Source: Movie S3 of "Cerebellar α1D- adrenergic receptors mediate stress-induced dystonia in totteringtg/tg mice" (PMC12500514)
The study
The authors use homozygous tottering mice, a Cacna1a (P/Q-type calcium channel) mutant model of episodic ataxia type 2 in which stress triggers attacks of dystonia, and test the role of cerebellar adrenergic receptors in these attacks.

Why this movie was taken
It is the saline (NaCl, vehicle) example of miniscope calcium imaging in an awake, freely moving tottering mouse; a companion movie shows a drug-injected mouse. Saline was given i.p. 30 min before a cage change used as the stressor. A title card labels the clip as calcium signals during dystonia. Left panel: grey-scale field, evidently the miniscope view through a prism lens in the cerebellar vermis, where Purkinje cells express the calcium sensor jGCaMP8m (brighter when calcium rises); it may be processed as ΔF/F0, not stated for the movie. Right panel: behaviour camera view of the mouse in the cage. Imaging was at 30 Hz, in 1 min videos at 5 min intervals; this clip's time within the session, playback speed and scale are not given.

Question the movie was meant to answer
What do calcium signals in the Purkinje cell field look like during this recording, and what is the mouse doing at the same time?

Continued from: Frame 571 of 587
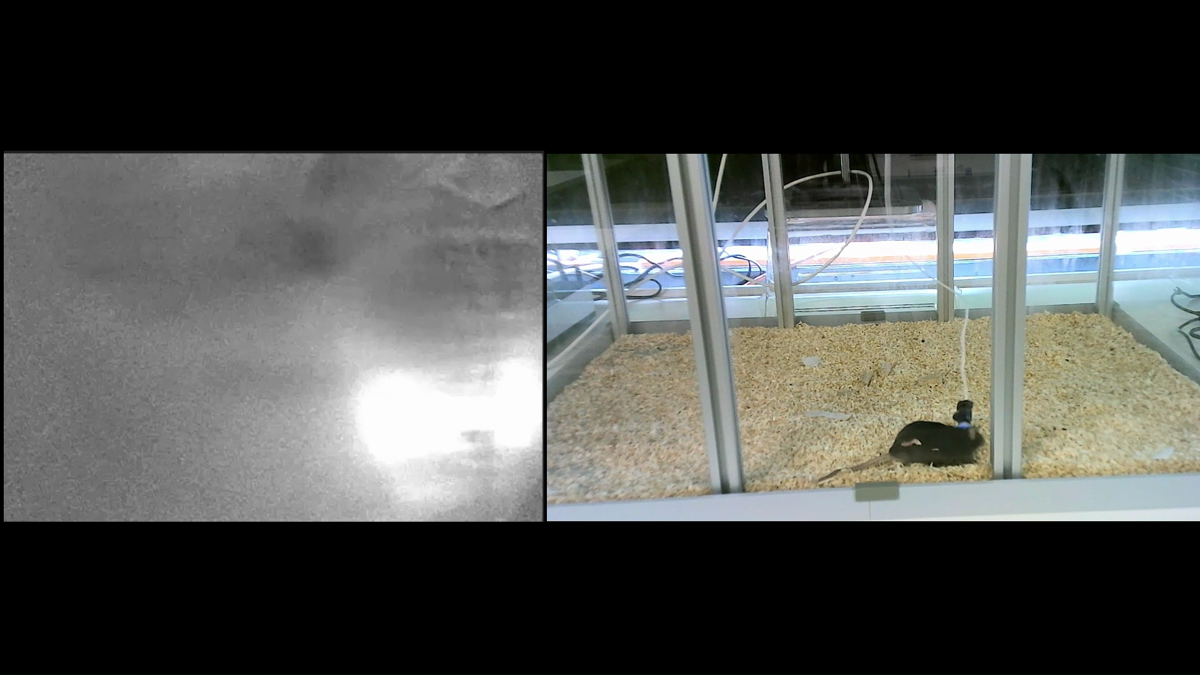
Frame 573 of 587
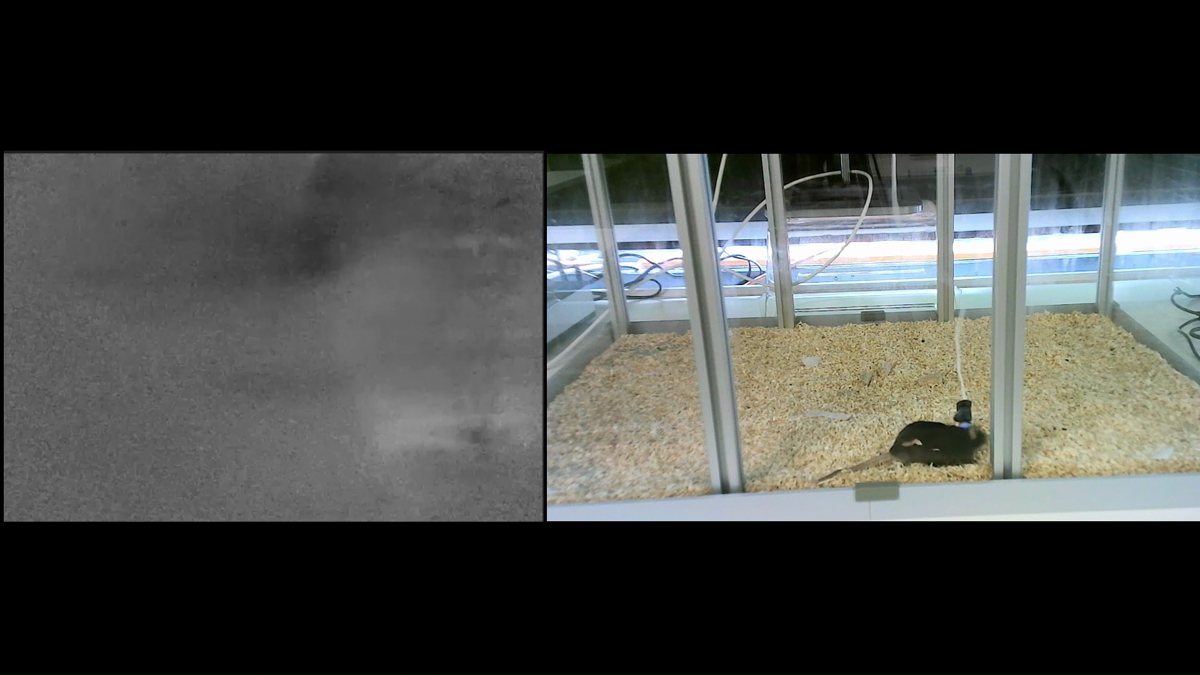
The Purkinje cells of the lower zone end their shared surge, and calcium is probably being cleared by pumps and buffers now that the climbing fibre volley is over. The jGCaMP8m signal first contracts to the inner and outer ends of the zone, then falls by about 70% in a single frame to a faint residue in the same footprint. jGCaMP8m itself needs roughly a tenth of a second or more to lose half its signal in other tissue (137 ms in fly visual neurons, PMC10060165), so successive frames here probably span more than one recording interval. The two ends may simply have been most strongly activated, since saturation hid their peaks. The surrounding glow fades with the zone, as scattered light from these cells would.

The small dark spot keeps its place as the surge decays, supporting a vessel shadow and arguing against a large tissue shift as the cause of the fall. No lower trough has followed yet. The dark strip in the upper zone evens out to grey while the wider field dims, which could be weak activity there or a slight focus change.

The mouse holds its side-on posture almost unchanged, with the hind foot still raised against its flank. The contraction therefore outlasts the calcium surge, and neither tracks the other frame by frame.

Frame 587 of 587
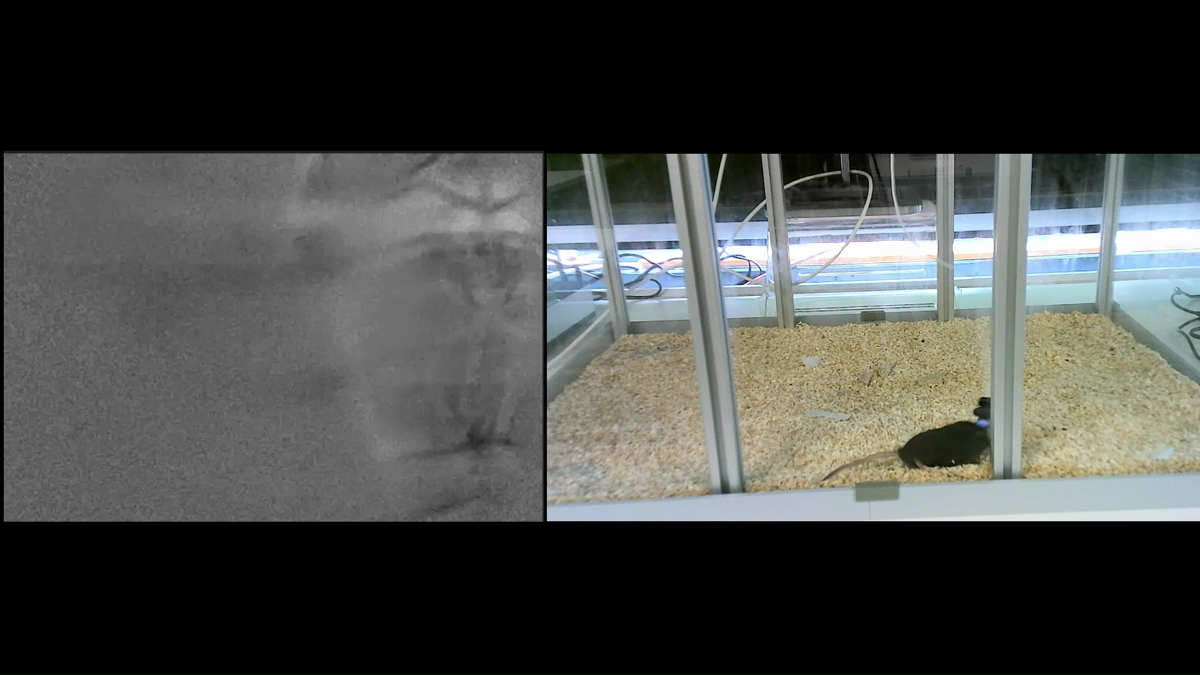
The Purkinje cells of the upper zone and its margin dip below baseline, and then one of their most widespread surges recruits the upper cells, the lower zone and the outer end of the middle zone together. jGCaMP8m signal goes from dark to near saturation within a frame, then shrinks to narrow parallel bands, fitting a climbing fibre volley shared across microzones, followed by clearance and smaller inputs. A lower-border band and the upper margin become active next, and only the upper margin is still bright at the end.

Dark vessel-like lines emerge while the mouse is still side-on and deepen as it shifts, in the same places as before, so a focus change probably contributes without a large sideways shift.

The mouse keeps its hind foot raised at first, then puts it down as it stretches forward and turns its head partly behind the cage post, and the surge comes about three frames after that release. It ends low and elongated. Repeated, partly synchronous calcium activity and repeated hindlimb lifting with trunk arching are both clear in this clip. Broad surges have come with the foot up, with it down and during a turn, so the two occur in the same attack without a fixed pairing.

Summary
Purkinje cells integrate parallel and climbing fibre input and inhibit the cerebellar nuclei, shaping posture. In tottering mice, reduced P/Q-type current makes their firing irregular, and during attacks they burst (PMC6177005). Playback speed is not given, so times are frame numbers.

After the title card (frames 1–110), jGCaMP8m shows repeated calcium swings in one part of the vermis. Narrow bands (111) give way to near-saturating surges (134, 137, 152) that decay over a few frames. Upper and lower zones then alternate (164–178), the lower zone surges repeatedly (187–235), and separated groups fire together (299, 506, 580). Later broad surges are sparser (299, 365, 506, 571, 580). Abrupt rises confined to strips fit synchronous climbing fibre input to microzones, an inference because spikes are unresolved. The whole field dims by almost half, mostly before about frame 350, probably from bleaching or baseline drift, so early saturation is partly a raised background.

The mouse crouches with head movements until about 245. It then arches its back and lifts a hind foot to its flank again and again (246–256, 340–355, 384–392, 406–422, 446–448, 468, 508–518, 562–577).

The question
The movie answers this well for description, less for cause. Purkinje calcium activity is repetitive and patchy: zones surge alone (235, 571) or together (299, 365, 580), then return towards baseline (183, 573) or appear below it (363, 405). The mouse stays in one part of the cage and shows recurring trunk arching and held hindlimb lifts, sometimes with splayed toes (258–268). This fits dystonia, which in tottering attacks starts in the hindlimbs (PMC10554815), and so supports the title, although no score or muscle recording is shown. Surges and lifts are not locked. The strongest arch comes without a broad surge (340–355), surges come without a lift (299, 365), one falls during a rapid turn (506), and one overlaps a held lift (571). In the companion drug-treated clip, labelled as without dystonia, the mouse moves about the cage, no frame has a comparable saturated area and the zone swings are about two to four times smaller in display units. Differences of animal, expression or scaling are not excluded, and without a pre-attack baseline the activity cannot be called attack-specific or adrenergic.

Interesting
First, zones divided by a stable border alternate (176–178, 240) yet sometimes fire together across a quieter strip (299, 506). Olivary coupling may switch between local and wider synchrony. I am fairly confident of the zones, less of the mechanism. Motion-corrected single-dendrite imaging with zebrin labelling, and silencing of the olive, would test it.

Second, the lower zone often looks dark before surging over nearly the same footprint (364–365), and is dark through many of the hindlimb lifts (258–262, 350–356, 405–422). Vessel-like lines keep nearly the same place but look light in the troughs and dark at other times (387, 553), so a large sideways shift is unlikely. Baseline subtraction, a focus change with posture or a real pause in firing remain. A calcium-independent reference fluorophore and simultaneous electrophysiology would separate them.

Third, patches just outside the active region brighten over tens of frames (about 320–420), far more slowly than the surges. Slow focus or tissue change is likelier than an independent Purkinje group. Raw fluorescence with a reference channel would test this.

